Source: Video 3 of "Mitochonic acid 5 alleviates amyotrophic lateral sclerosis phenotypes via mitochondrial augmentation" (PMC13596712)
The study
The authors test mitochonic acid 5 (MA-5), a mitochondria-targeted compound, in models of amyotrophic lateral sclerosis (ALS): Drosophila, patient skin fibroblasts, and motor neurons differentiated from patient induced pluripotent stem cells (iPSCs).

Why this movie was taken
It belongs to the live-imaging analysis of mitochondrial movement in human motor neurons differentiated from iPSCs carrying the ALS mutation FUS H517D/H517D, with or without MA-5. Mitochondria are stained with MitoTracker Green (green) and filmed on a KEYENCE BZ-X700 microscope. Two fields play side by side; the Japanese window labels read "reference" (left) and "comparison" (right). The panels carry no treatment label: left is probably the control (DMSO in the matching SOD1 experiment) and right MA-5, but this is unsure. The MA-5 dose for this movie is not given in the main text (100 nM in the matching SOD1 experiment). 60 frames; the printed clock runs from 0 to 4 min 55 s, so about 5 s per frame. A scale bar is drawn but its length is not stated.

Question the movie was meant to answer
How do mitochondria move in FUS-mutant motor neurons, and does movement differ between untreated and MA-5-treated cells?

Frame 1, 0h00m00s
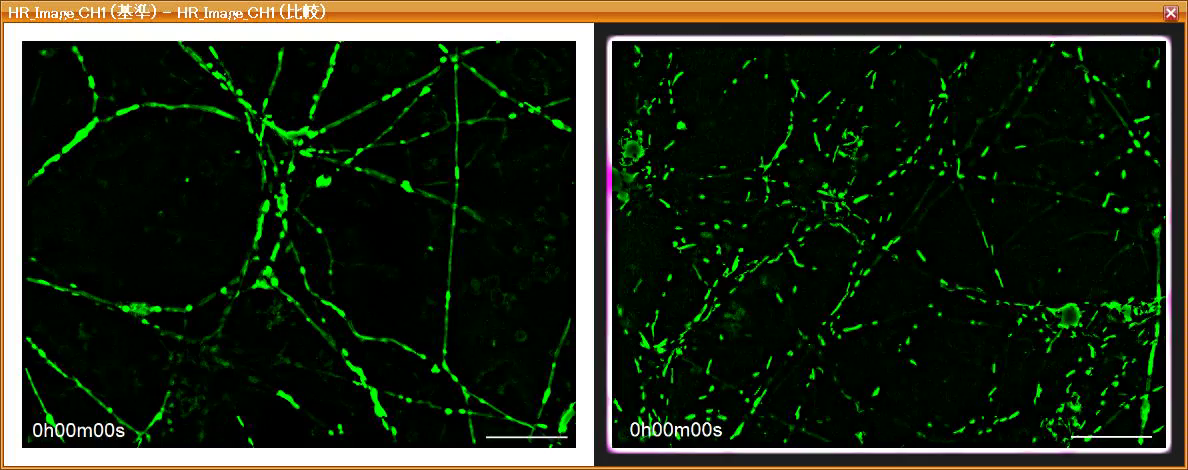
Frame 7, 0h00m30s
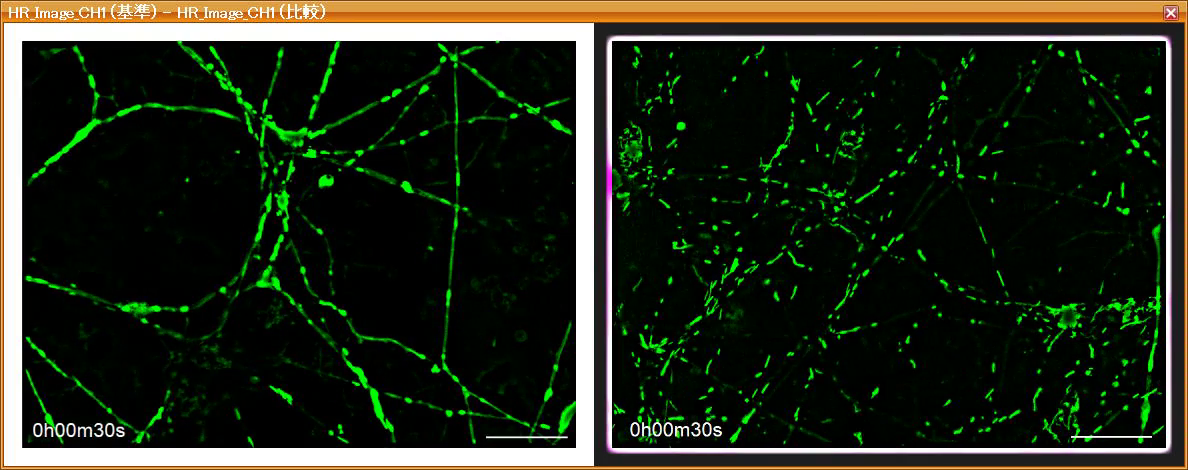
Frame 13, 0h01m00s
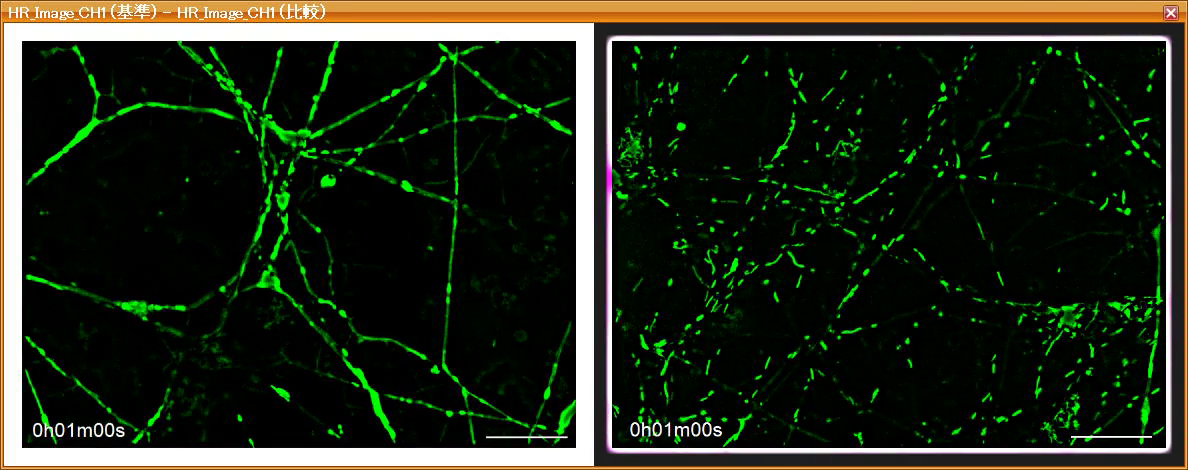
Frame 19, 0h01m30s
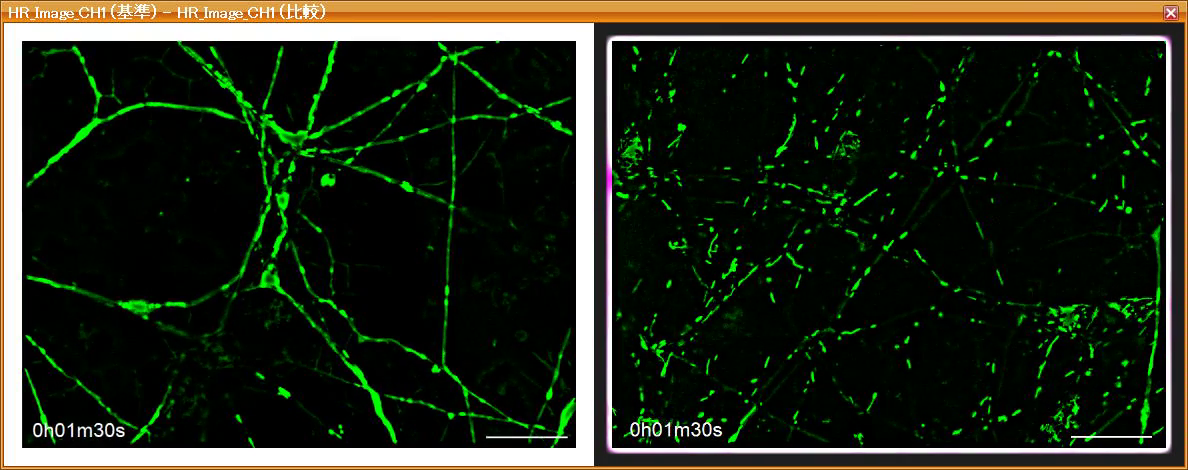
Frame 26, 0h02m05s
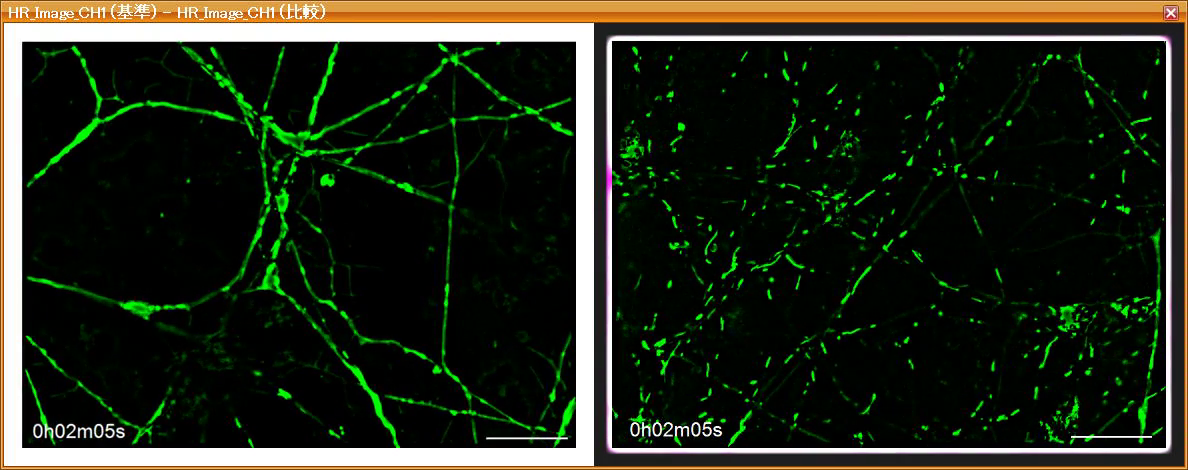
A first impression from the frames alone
The neurite network remodels mechanically: the lower hub swelling moves sideways and its strand straightens while nearby specks stay put. Seen: the lower hub swelling starts offset from the upper one, joined by a slanted strand. By the end it has moved sideways by roughly half its own width or more (by eye), and the strand is nearly vertical. The upper swelling and two isolated specks beside the hub hardly shift, so simple stage drift does not explain it. The notes mention neurite movement only in general terms and say the swellings held position. Established: neurites carry tension, and bundles can zip and unzip at junctions. Inference: tension is being redistributed through this web, carrying mitochondria passively. That would add false motility here and would differ between a taut web and the flatter comparison culture.

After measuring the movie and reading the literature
One neurite junction closes beside nearly still specks
In one field of ALS motor neurons, one of ten inspected neurite junctions clearly closed up over five minutes as its left arm slid sideways to its neighbour, most likely the zippering known from other neurons, although a contracting small cell body is not excluded.

In the left field of the FUS-mutant motor neuron movie, neurites meet at a bright hub, and below it lies a smaller three-way node. The first reader saw that node move sideways and its strand straighten while specks stayed put. One such node exists, and its change is real, but it is better described as the left arm moving to its neighbour.

A kymograph shows two bright strands converging. Corrected for the horizontal motion of two specks, the left arm moves 12.8 px and the right arm 3.6; the gap shrinks from 13.5 to 4.3 px. Specks end within about 1 to 3 px of their start and the panel shifts less than 1 px. About 1.2 px of the left arm's motion is a step at frames 19-20, where the whole picture also jumps. The upper swelling holds its place, and the strand does not straighten: its tilt wanders and ends where it began.

The event is not widespread. By eye, none of nine other junctions in this field clearly closes the same way, although five change ambiguously, and none of eight in the SOD1 movie does.

The likeliest account, at about even odds, is zippering: adhering neurite shafts draw together and a junction collapses. In mouse olfactory axons vertices move at 0.2-2 um/min and triangular loops collapse. Here the gap closes at about 0.5 or 1.2 um/min, depending on an assumed bar of 20 or 50 um. Several results count against it. My test for an advancing vertex did not show one, the node's interior is grey rather than empty, and its area rises before it falls. A small cell body contracting would fit those facts. Focus also changes, since specks fade or brighten, though neurite widths and the focus metric stay nearly flat. Nothing measures force, so redistribution of tension is untested; the nearest paper links loop collapse to falling tension. 

The proposed difference between the two cultures is not supported: transverse shifts have equal medians in both FUS panels, and moving mitochondria contaminate the right one.

The source passages and all four supplemental figures report mitochondrial velocities but not neurite motion. The moving arm's speed is of the same order as the untreated velocity in Figure S3D. That is a caution from one arm, not evidence that the published numbers are affected. What remains new is one probable example of a known behaviour in human motor neurons.

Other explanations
1. Contraction or rounding of a small cell body or swelling, pulling in its neurites, about 30%. For: grey filled interior; thresholded node intensity 42.6 to 24.8 and area falls late. Against: area first rises; two discrete strands converge. Needs a nuclear or membrane marker.
2. Focal change through a tapered node, about 14% as sole cause. For: one speck fades from peak 221 to 8, another fades 236 to 155, a third brightens 94 to 156; faint processes appear; a small step at frames 19-20. Against: focus metric 0.063-0.069 and neurite widths are nearly flat; neighbours do not shift comparably. It probably contributes to late fading.
3. Mitochondria moving inside fixed arms, about 5%. For: the dye marks mitochondria. Against: the bright outline moves continuously across the arm's direction.
4. Stage drift or splice as the whole cause, about 1%. Against: specks and panel registration. The 19-20 step explains only about 1.2 px.
5. Light damage could trigger 1 or zippering: mean signal falls 15.3 to 11.4. Not testable here.

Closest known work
PMC5478281 (opened, passages read), nearest: mouse olfactory axons zipper and unzipper spontaneously at 0.3-2.0 um/min, with repeated gradual collapse of triangular loops to one vertex. Same: closing three-way node, comparable slow pace. Differs: there vertices were tracked, tension and adhesion measured, events of 10-20 min, no mitochondrial dye.
PMC4699001 (opened, read in full): 30 spontaneous zippering events, 0.2-1 um/min. Same process.
What is left as new: one probable example in human FUS-mutant iPSC motor neurons seen with a mitochondrial dye; no new mechanism.
PMC5084152 and PMC5636840 (search openings only; not opened): mitochondrial transport quantification, and transport defects in FUS-ALS motor neurons; whether either corrects for passive axon motion was not checked.

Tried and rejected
Whole-node translation and strand straightening: rejected. Stage drift: rejected. Advancing zipper vertex by two-peak rows: not shown, contaminated late. Taut-versus-flat difference: ridge-profile matching gave median 3 px in both FUS panels and 1 px in both SOD1 panels by frames 56-60; the synthetic shift was recovered, but isolated moving mitochondria contaminate the right FUS panel and bars differ (81 versus 41 px), so neither a treatment nor a genotype difference is claimed. Mask overlap: confounded by fading. Fixed-threshold tracking of the node jumped as lobes merged. An earlier statement of mine that frames 19-20 leave no step was wrong and is corrected.

